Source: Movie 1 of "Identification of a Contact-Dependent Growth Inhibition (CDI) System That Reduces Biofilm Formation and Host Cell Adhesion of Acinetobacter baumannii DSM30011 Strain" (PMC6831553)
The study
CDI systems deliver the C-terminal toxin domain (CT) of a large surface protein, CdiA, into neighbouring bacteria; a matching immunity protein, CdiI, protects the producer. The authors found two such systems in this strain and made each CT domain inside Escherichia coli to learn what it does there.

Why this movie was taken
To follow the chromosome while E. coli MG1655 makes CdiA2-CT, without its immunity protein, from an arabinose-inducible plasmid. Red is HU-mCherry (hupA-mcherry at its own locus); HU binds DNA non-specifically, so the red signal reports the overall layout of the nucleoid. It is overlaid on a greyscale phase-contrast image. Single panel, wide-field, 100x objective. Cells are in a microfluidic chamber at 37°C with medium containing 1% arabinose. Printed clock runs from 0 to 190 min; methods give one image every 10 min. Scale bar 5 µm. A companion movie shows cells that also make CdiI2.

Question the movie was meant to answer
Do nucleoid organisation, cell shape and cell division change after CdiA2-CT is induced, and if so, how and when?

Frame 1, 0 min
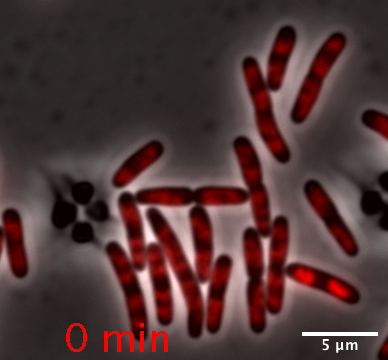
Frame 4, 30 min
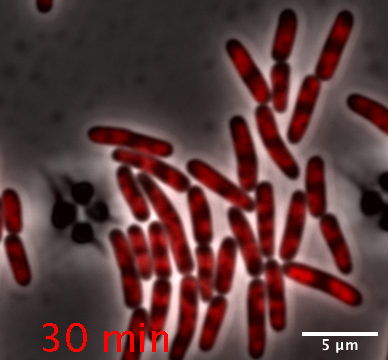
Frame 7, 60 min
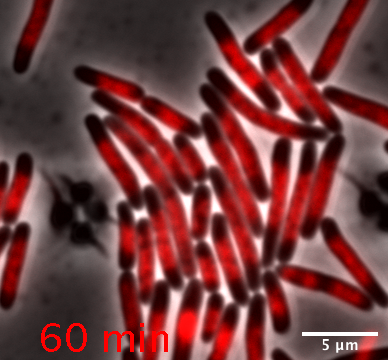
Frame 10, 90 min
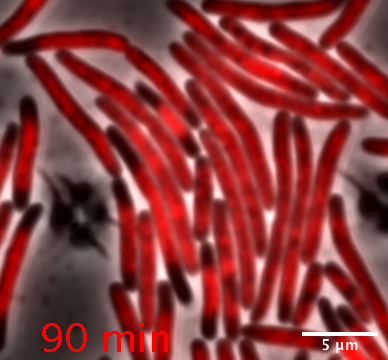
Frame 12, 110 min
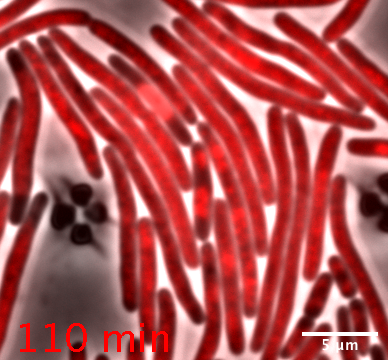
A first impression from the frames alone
The one cell that already looked abnormal at induction founds part of the lineage that escapes the toxin. Seen: at 0 min one cell has two compact, very bright HU masses and lengthens little in the first hour. Its HU dims as its neighbours brighten, it divides by 80 min, and some short, lobed, dividing cells at 100-190 min can be followed back to it. Every neighbour of normal appearance filaments. Inference: a slow-growing or pre-stressed state at induction may have limited arabinose uptake, toxin synthesis or replication-dependent damage, so survival may have been set before exposure. Plasmid loss, mutation and failed induction are equally open, and this is one lineage.

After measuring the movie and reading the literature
One slow, odd-looking cell founds a toxin-escaping family
In one movie, a single E. coli cell that was already slow-growing and had dense bright DNA masses when the toxin was switched on went on to found a normally dividing family while most cells around it became filaments, but whether its odd state saved it, or it simply could not make the toxin, was not tested.

What cannot be tested comes first: nothing in these files marks the plasmid or the toxin, so why this cell escapes is inference, and it is one lineage in one movie.

E. coli cells made to produce the DNA-damaging toxin CdiA2-CT mostly stop dividing and become filaments. One cell does not, and it already looked different at time 0: the single outlier among 15 segmented cells or clumps, with two compact HU masses (mean 109 against 54-84). It lengthens slowly, doubling in about 140-175 min, while the one neighbour measured doubles in about 60. Its dimming is mainly dilution: total HU barely changes (127k to 138k) as it lengthens by half, whereas the neighbour's rises 2.6-fold. It then opens its nucleoid, divides at 70-80 min, and its descendants divide at about 100-110 and 150 min. Two granddaughters double in 50-53 min, near the immune control's 43-52 min.

Some measurements do not help. Early descendant HU equals that of the adjacent filament (101-104 against 106-108), and separates only after a contrast jump. Not all neighbours filament; at least one stays short with condensed HU. Some short cells nearby enter from outside.

The interpretation is partly supported. The odd state preceded escape, but mere slowness should not protect descendants once they grow fast in arabinose medium. A lasting inability to make toxin is simpler. Plasmid loss could also explain the odd start, because the plasmid carries chloramphenicol resistance and blocked translation compacts nucleoids (abstracts). But the passages read do not say whether the drug was present, and if it was in the chamber, recovery would not be expected.

Counts also speak against a rule. In Figure 2's toxin field a larger short-cell cluster at 160 min seems to come from near an ordinary cell, not the bright compact cell beside it (snapshots only). So at most 1 of 2 escaping groups fits the founder pattern. Bright compact cells occur with immunity too, and some are still bright at 160 min. In Video 5, another toxin, 0 of 2 bright slow cells found a family. Video 3, the same toxin, shows no escaping family in the frames viewed.

The paper shows founder and cluster in Figure 2 but the passages read discuss neither. Figure 3 and the Figure S1 images were not opened. Pre-exposure histories of survivors are known for antibiotics (PMC12074638), and plasmid-free escape is ordinary (established knowledge). The lineage is real; its cause is open, most likely a cell unable to make toxin. A plasmid marker or chloramphenicol plating of survivors would decide.

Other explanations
1. Coincidence: escape (plasmid loss, mutation, failed induction) is unrelated to the odd start, about 30%. For: of the 2 escaping groups seen (this family; a larger short-cell cluster in Figure 2 at 160 min), the second appears to arise by an ordinary dim cell, not the bright compact cell beside it, which is still a bright spot at 20 and 60 min (four snapshots, not tracked). So at most 1 of 2 groups, and 1 of the 2 bright compact cells I noted in that field, fits the founder pattern. Against: here the only tracked escaper is the only strong outlier.
2. First reader's model, a slow or pre-stressed state limits uptake, synthesis or damage, about 15%. For: the slow cell survives and gains little HU. Against: descendants doubling in 50-53 min do not filament for about 100 min, so it needs an added stable uninduced state.
3. Late waker from the overnight culture, about 5% alone: diluted to OD 0.05 and loaded at 0.1, about one doubling. May explain the odd start but not lasting escape.
4. All-or-none arabinose induction, about 5%; 1% arabinose is high.
5. Artefact of tracking, contrast or bleaching: rejected for the lineage and growth, which come from shape; not excluded for small HU differences.

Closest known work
PMC12074638 (opened, passages): nearest known. Single-cell histories of E. coli before lethal antibiotic; survivors come from growing or non-growing cells depending on drug and culture, and for ciprofloxacin all identified survivors were growing beforehand. Same: asks whether pre-exposure state sets survival. Differs: antibiotic rather than self-made toxin, and here cells divide during exposure. Left as new: only one anecdotal lineage under CdiA2-CT.
Abstracts only: PMC4822139 (uneven growth resumption, tolerance); PMC10899753 (plasmid loss seen in single cells, where loss kills); PMC11428644 (arabinose-induced hipA dormancy); PMC3711423 (arabinose uptake and pBAD variation); PMC4488752 and PMC2586660 (condensed nucleoids after translation block).
Source PMC6831553: opened, passages.

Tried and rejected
Automatic segmentation merged crowded cells, so lengths were hand-traced and only one neighbour was measured. Clipping, duplicate frame and contrast jump checked: they do not create the lineage or growth result but limit HU comparison. A second odd founder was sought and not found: 0 of 2 bright cells in Video 5, and the second bright compact cell in Figure 2's toxin field did not visibly found the nearby cluster, at a resolution too low to track.

